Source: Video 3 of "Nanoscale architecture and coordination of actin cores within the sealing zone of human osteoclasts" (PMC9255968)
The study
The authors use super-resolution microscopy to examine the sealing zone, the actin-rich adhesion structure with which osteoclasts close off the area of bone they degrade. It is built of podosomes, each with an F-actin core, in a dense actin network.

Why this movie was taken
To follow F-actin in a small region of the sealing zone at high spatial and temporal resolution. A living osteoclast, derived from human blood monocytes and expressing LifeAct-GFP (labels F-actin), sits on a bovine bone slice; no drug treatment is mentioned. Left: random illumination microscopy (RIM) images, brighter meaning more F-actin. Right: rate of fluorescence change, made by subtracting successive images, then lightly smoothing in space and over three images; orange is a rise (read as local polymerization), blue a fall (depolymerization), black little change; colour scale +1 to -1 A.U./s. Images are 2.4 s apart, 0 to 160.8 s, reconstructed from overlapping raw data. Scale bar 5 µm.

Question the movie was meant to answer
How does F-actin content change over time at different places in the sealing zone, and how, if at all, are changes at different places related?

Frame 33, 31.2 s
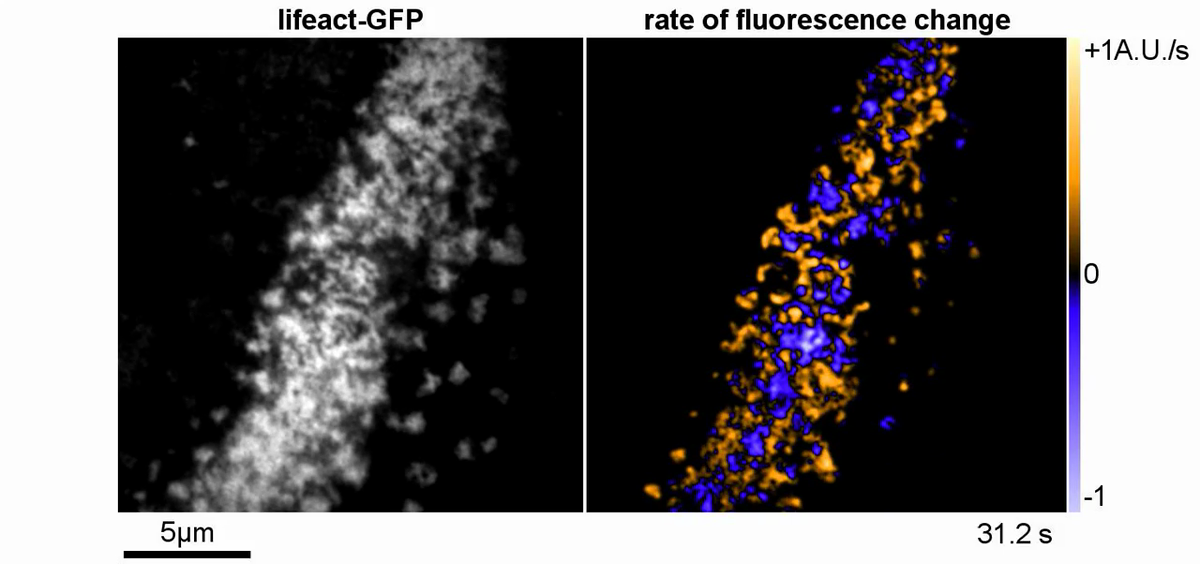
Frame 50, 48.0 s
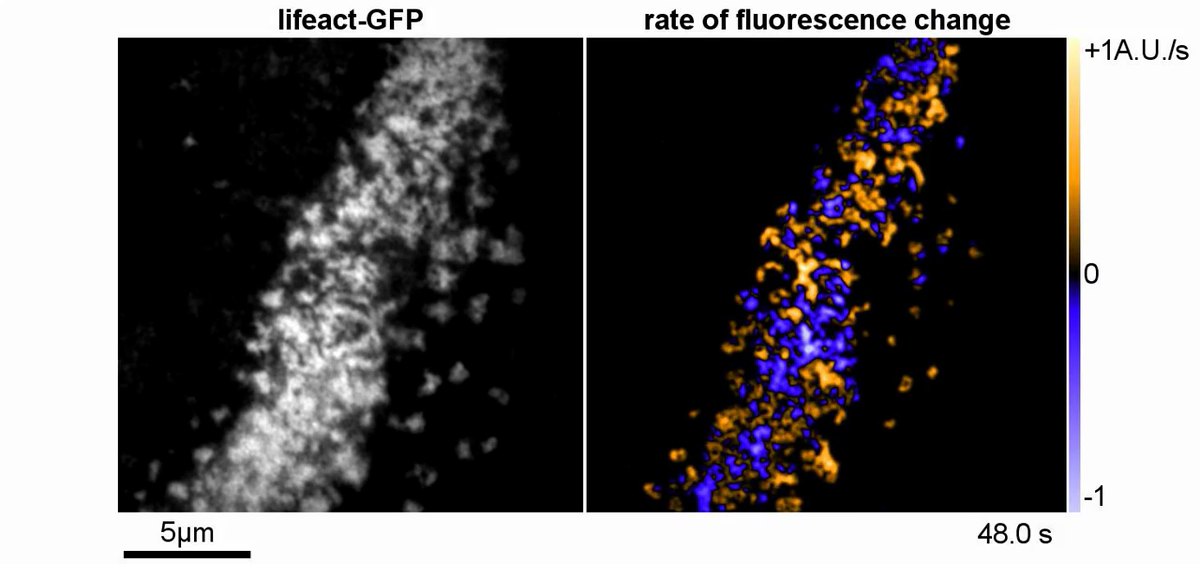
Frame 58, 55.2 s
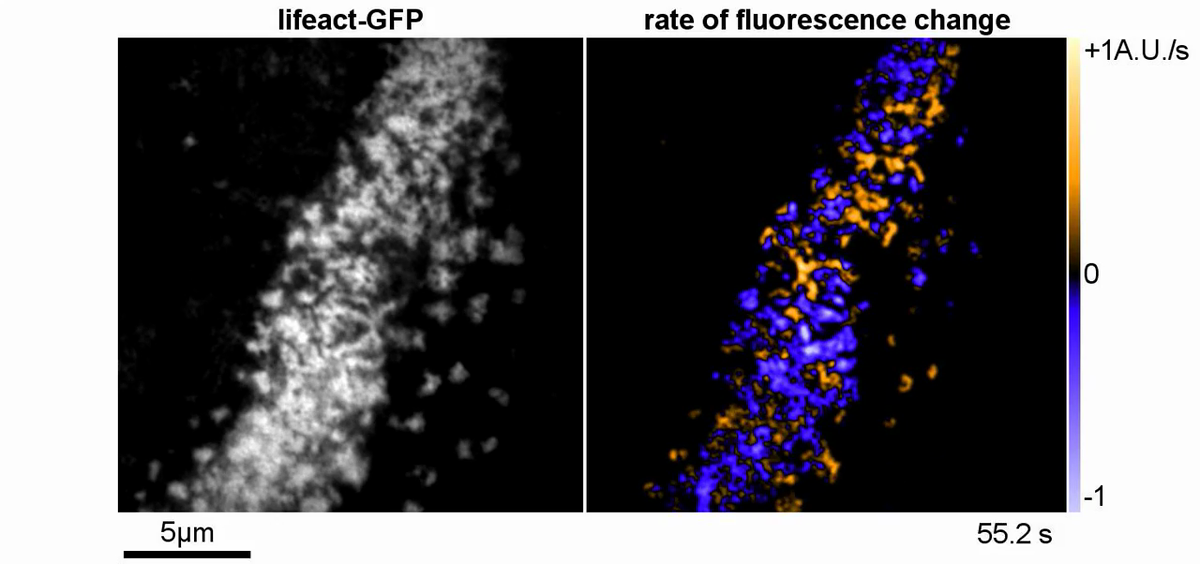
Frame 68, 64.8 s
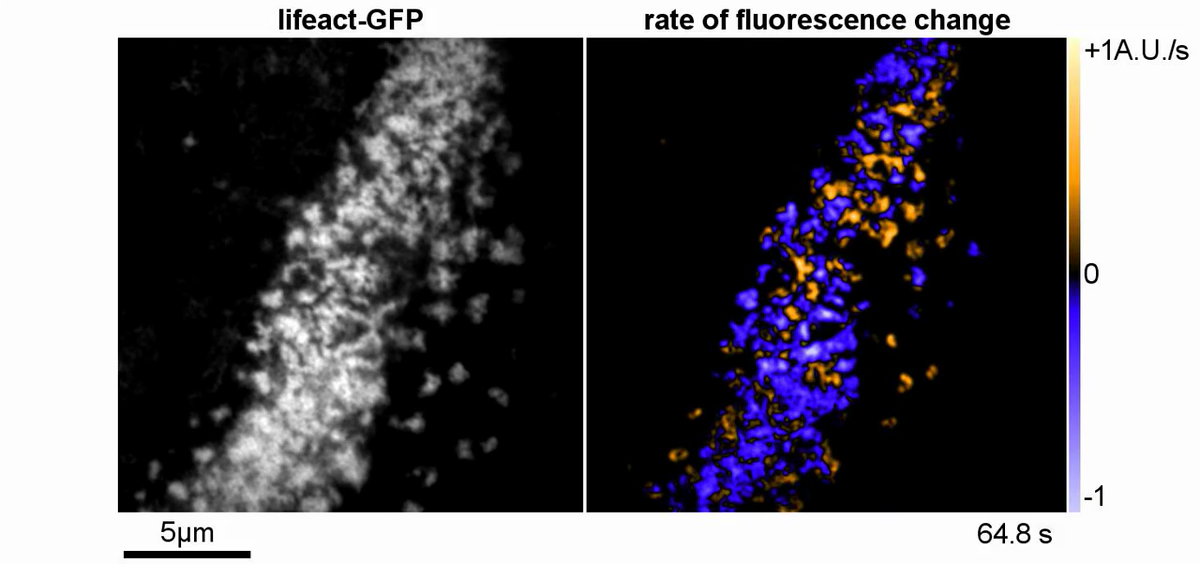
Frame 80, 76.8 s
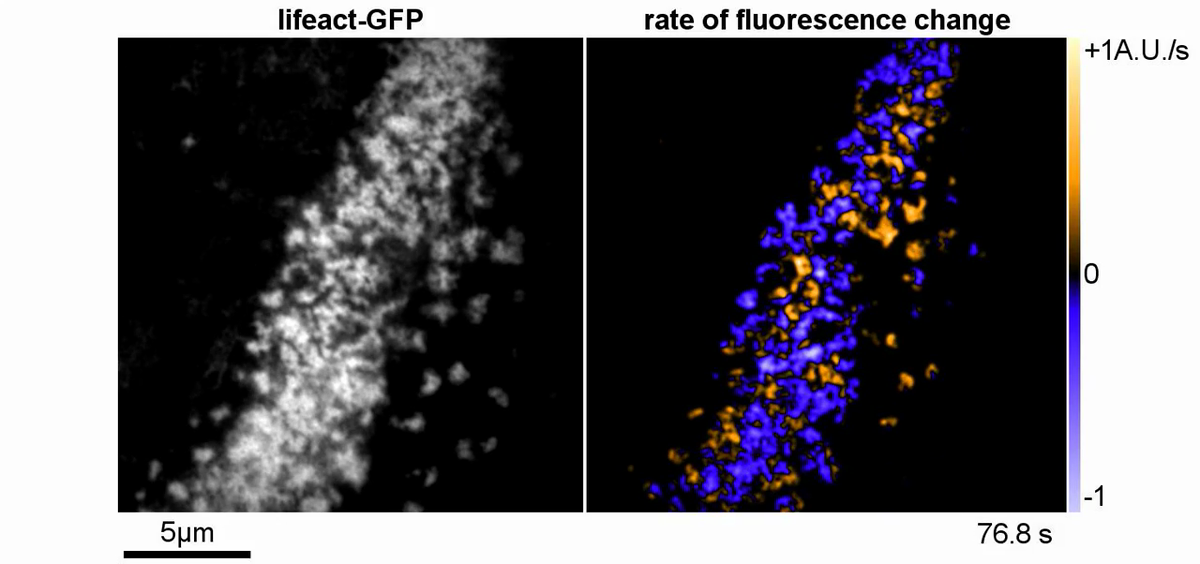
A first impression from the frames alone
Two adjacent podosome groups appear to exchange phases: core loses while flank gains, later core gains while flank loses. Seen in the maps: at about 26-50 s the mid-belt core is in strong loss and the flank group in strong gain; by about 106-146 s much of the same core is in strong gain while a strip overlapping the former flank group is in strong loss. Both signs reverse with the border in roughly the same place. Inference: antiphase coupling, by competition for actin monomer or Arp2/3 or by tension shifting from one group to the next, would give such an exchange. Two independent slow fluctuations could do so by chance, and only one exchange is seen.

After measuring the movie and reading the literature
Neighbouring podosome groups fluctuate oppositely, no evidence of exchange
In an osteoclast's sealing ring, one patch of actin dims then partly recovers while its neighbour brightens then partly fades, but patches picked the same way far apart show this as often, so nothing shows that neighbours trade actin.

First, what came out against the claim. If touching podosome groups traded actin, a losing group next to a gaining group should swap roles more often than two such groups far apart. They do not: in V2, 158 of 427 abutting pairs swapped (37.0%) against 3820 of 10186 distant pairs (37.5%); in V4, 2 of 33 against 48 of 171; in this movie, in the same windows, 4 of 7 against 25 of 48. Photoactivation or perturbation, which the mechanism would need, cannot be done with these files.

What is seen, in one pair in one cell. A mid-belt patch loses F-actin signal for about 100 s and regains under half of it, while a patch about 1.9 µm away gains early and partly loses later: core 174, 121, 144; flank 137, about 168, 152. The changes are in the raw images, and nothing slides across the border (shift at most 0.3 px). Opposition over the record is strong (r = -0.86; -0.97 with the belt mean removed).

The swap is incomplete. The main flank disc keeps its gain; the late loss is an edge strip that starts falling at about 62 s while the core still falls. The core turns at 106 s, the flank at 70 s, and the core loses about three times what the flank gains.

Unselected sites agree. In V3, 1049 of 9239 pairs at 1.2-2.4 µm are strongly opposed (11.4%) against 6960 of 50302 beyond 4 µm (13.8%). Sites from two unrelated cells are opposed in 15-16% of pairings. In V2, opposed neighbours are uncorrelated in the next window, and the method detects planted antagonism.

Against my reading: in V3 alone abutting groups are strongly opposed more often than distant ones (19 of 34 against 61 of 163, overlapping windows); phase-randomised surrogates give only 4.6%; and one special pair cannot be excluded. Histogram matching, described in Methods, might add weak compensation; that is untested.

What is already in print. Fig 3B' plots two cores that map inside this patch, with matching minima; Fig 3C shows correlation decaying towards zero; Fig 6 says clusters are little correlated; the Discussion proposes neighbouring islets relaxing while others seal. A model with shared G-actin gives weak anticorrelation in simulation that its authors did not find in dendritic cells.

Verdict: real but ordinary out-of-phase fluctuation of neighbouring islets, essentially as the paper describes. Antiphase exchange is not supported; its cause is untested.

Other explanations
1. Competition or exchange of actin monomer or Arp2/3, or tension handed from one group to the next (about 5%). For: pair r = -0.86, opposite signs in both windows, and the small V3-only excess (19 of 34 against 61 of 163). Against: no abutting excess in V2 or V4, no persistence in V2, turning points about 36 s apart, unequal amounts, main flank disc keeps its gain. No perturbation or photoactivation exists, so the mechanism is untested.

2. Normalisation artefact (about 5% as main cause). Methods describe histogram matching of stacks before core analysis; it can build in belt-wide compensation. Whether this movie was so treated is not stated, and unprocessed data are not available here, so this is untested. Against: it would not pick out one local pair.

3. Lateral movement of podosomes across a border (under 3%). Local shift at most 0.3 px, about 0.01 µm.

4. Overreading of the display (true in part). The rate map shows rate only, so loss in an edge strip reads as loss of the flank group.

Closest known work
Nearest: PMC9255968 (source, opened): same cell, synchrony within islets, little correlation between them, neighbours proposed to relax while others seal. It does not claim exchange.

PMC10202956 (opened): dendritic-cell podosome clusters; a model with G-actin diffusion gives a small anticorrelated zone in simulation that, the authors say, does not appear in their experiments (29,642 pairs). Same idea and same negative outcome; differs in cell type, period (about 400 s) and substrate.

PMC5062568 (opened): dendritic-cell podosomes; neighbours correlated, distant pairs uncorrelated, travelling waves; no exchange in the passages read.

Proag et al. 2015 is known only through citation, not opened.

Left as new: only the description of one pair, and a negative count for coupling between abutting groups.

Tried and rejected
Podosome movement: none. Drift, focus, saturation: not the cause. Belt-mean removal by subtraction or ratio: same result. Negative dip at 1.2-2.5 µm in V2-V5: none. Persistence over successive V2 windows: none. Selection-matched abutting-group test: no excess in V2 or V4; small excess of r < -0.8 in V3 only. Phase-randomised surrogates gave 4.6% r < -0.8, below the observed 11-14% at all distances; they erase the trends of short slow traces, so cross-cell pairing is the fairer null. The arithmetic for 5-20% exchanger pairs is not an independent detection test. Limits: V2 frame spacing taken as 6 s (301 distinct frames in 30 min), only part of the ring used in a check, and wide-field blur favours positive r between close sites; V4 has 22 frames at 9 s; V5 was read from the red channel of a merged display.

